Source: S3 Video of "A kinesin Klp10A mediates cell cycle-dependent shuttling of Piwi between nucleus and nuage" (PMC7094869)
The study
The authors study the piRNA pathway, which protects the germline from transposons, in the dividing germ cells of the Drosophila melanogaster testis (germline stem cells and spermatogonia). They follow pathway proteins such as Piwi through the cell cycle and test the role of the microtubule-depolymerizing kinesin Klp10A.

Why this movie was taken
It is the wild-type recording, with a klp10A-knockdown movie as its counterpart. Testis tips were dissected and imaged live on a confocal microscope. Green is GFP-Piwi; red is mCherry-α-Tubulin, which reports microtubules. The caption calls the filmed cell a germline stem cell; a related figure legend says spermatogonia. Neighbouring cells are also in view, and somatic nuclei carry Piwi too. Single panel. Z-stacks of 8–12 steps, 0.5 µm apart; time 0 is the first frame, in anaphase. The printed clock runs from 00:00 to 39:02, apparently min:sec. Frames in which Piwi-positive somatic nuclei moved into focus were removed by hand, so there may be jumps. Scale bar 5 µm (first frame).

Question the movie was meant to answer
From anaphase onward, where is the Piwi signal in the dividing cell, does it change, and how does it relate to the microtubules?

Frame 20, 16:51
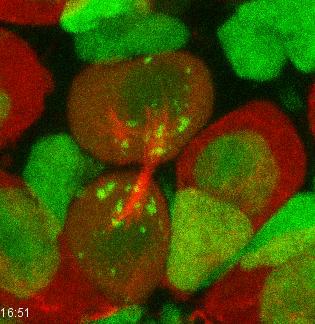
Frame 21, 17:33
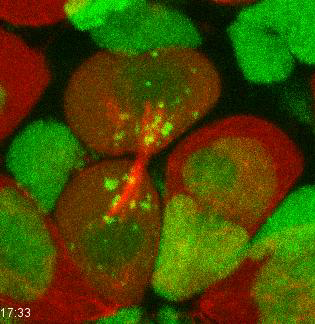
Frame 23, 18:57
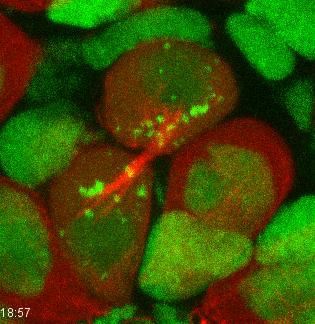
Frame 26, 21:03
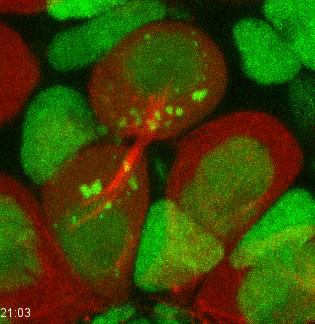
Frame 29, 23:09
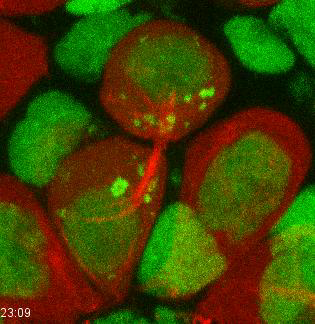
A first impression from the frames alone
Piwi returns to the nucleus in two phases: diffuse pool first, granules later. Frames: nuclei refill from 16:51 to about 27:05 while large granules remain bright and the diffuse cytoplasm darkens. The largest granules then dim and shrink from about 29:00 to 39:02, when nuclei are already at plateau. Inference: the granules are a slowly exchanging store and not the main source of early nuclear Piwi. The late loss may be the regulated release step that Klp10A affects. Bleaching explains little because nuclear signal does not fall in parallel until a slight whole-field drop at 36:23.

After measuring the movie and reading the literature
Granules look too small to refill nuclei
In the two normal recordings we could measure (6 daughter cells), the bright Piwi granules seem to hold too little Piwi to refill the new nuclei, so most of it probably comes from Piwi spread through the cytoplasm, although nobody has yet traced where it comes from.

Three limits first. Where nuclear Piwi comes from cannot be traced in these films. The late granule phase failed its only wild-type repeat (0 of 1). Granules lose signal during import in S1 and S2 too.

During mitosis Piwi leaves the nucleus; some collects in nuage granules and much is diffuse. The first reader proposed that nuclei refill from the diffuse pool first and granules empty later.

In the main movie both nuclei refill smoothly, with 10%, 50% and 90% points at 10.4, 18.2 and 25.0 min, while diffuse cytoplasm reaches 50% at 21.1 min. Pooled granules fall from about 70-77k to 50k during import and to 10k by 39 min. Small granules of the upper daughter lose about 65% during import. The largest granule in 2 of 2 daughters stays bright to about 30 min, then dims; the upper one is flat while the cytoplasm halves. Bleaching and a step at frame 45 contribute, but dimming begins earlier.

The stronger point is size. With spheres assumed, diffuse loss equals or exceeds the nuclear gain. The peak granule pool is about 5% of that gain for projections and 21-27% for single sections; loss during import is 7-15% on the generous estimate. In S1 (4 daughters, pooled) the pool is 3-18%. S1 granules lose Piwi during import, with Vasa mostly staying in 2 of 3 tracked.

In klp10A-RNAi S2, corrected with a reference nucleus, nuclei rise 1.9-2.8-fold in 4 of 4 daughters with granules present, but granule signal also falls 30-50% in 4 of 4. S4 agrees in direction but has a brightness step.

The paper suggests that Piwi released from nuage returned to the nucleus. S9 shows diffuse Piwi in mitotic cells without measuring it, S10 scores two categories, and S11 shows RNAi cells with both nuclear Piwi and granules. I found no budget in the passages read or in searches. The nearest other opened paper bleached Vasa and Spn-E, not mitotic Piwi.

Verdict: 'granules are not the main source' is a modelled inference for 6 wild-type daughters in two movies (about 0.6). 'Two phases' holds only for the largest granules of one division. A Klp10A-controlled late step is untested. Photoconverting diffuse or granular Piwi in telophase, FRAP on small and large granules, and raw z-stacks would decide.

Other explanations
1. The paper's reading: Piwi released from nuage supplies the nucleus. For: granules lose signal during import in the main movie, S1 and S2. Against: pool too small by modelled budget. About 0.2 as the main source.
2. Conveyor: cytoplasmic Piwi cycles through granules before import. For: Vasa recovers with a half-time of about 23 s with full-length Tejas in S2 cells. Against: the largest upper granule stays flat while the cytoplasm halves. Not excluded, above all for small granules. About 0.2.
3. No second phase, only size-dependent partitioning as the cytoplasm empties. For: S1 and S2 show loss during import; small granules track the cytoplasm. Against: the two largest granules of the main movie are flat, then fall. About 0.45 as the account of timing, now the leading one.
4. Fusion tops up the largest granules and hides loss: the lower one merges from lobes at 19-23 min. About 0.3.
5. Bleaching or focus drift causes the late dimming. Reference nuclei fall 2-17% and the red channel steps at frame 45. Contributes; dimming starts at 31-33 min in 2 of 2 while nuclei are level. About 0.2 as the main cause.

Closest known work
Nearest opened: PMC7094869 (source): same cells, granule fading and nuclear return; it attributes the return to release from nuage. Left as new: the budget saying granules are a minor pool, and the size difference seen in one division.
PMC10412688 (opened by keyword): FRAP of Vasa and Spn-E; Vasa over 80% recovered within 90 s with full-length Tejas in S2 cells, Spn-E rather static. No Piwi FRAP and no mitosis in the passages seen.
PMC4726654 (opened by keyword): Piwi cytoplasmic in embryonic primordial germ cells, nuclear in somatic cells; no post-mitotic return in the passages seen.
PMC8437436 (abstract opening only): cytoplasmic bodies derived from mitotic interchromatin granules; analogy.
PMC9002060 (abstract opening only): nuage protein Kotsubu in male germline.
Eight searches gave no paper measuring diffuse against granular Piwi at mitotic exit.

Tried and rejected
Import starting at 16:51: rejected, near 10 min. A clean two-phase split of all granules: rejected. Late phase as a general feature: not reproduced in S1. My earlier statement that S2 granules are simply retained: narrowed, they lose 30-50% after reference correction; the uncorrected S2 rise in a check was inflated by a display change. Saturation as the cause of the big-granule plateau: rejected. Projection-only budget: not trusted, since chromatin-dark nuclei suggest thin sections; the single-section estimate raised the share from about 5% to 21-27%. Lower-daughter pooled sum after frame 44 and S1 frame 27 pooled sum: discarded. S1 single-granule tracks jump in some frames and serve only for the trend.

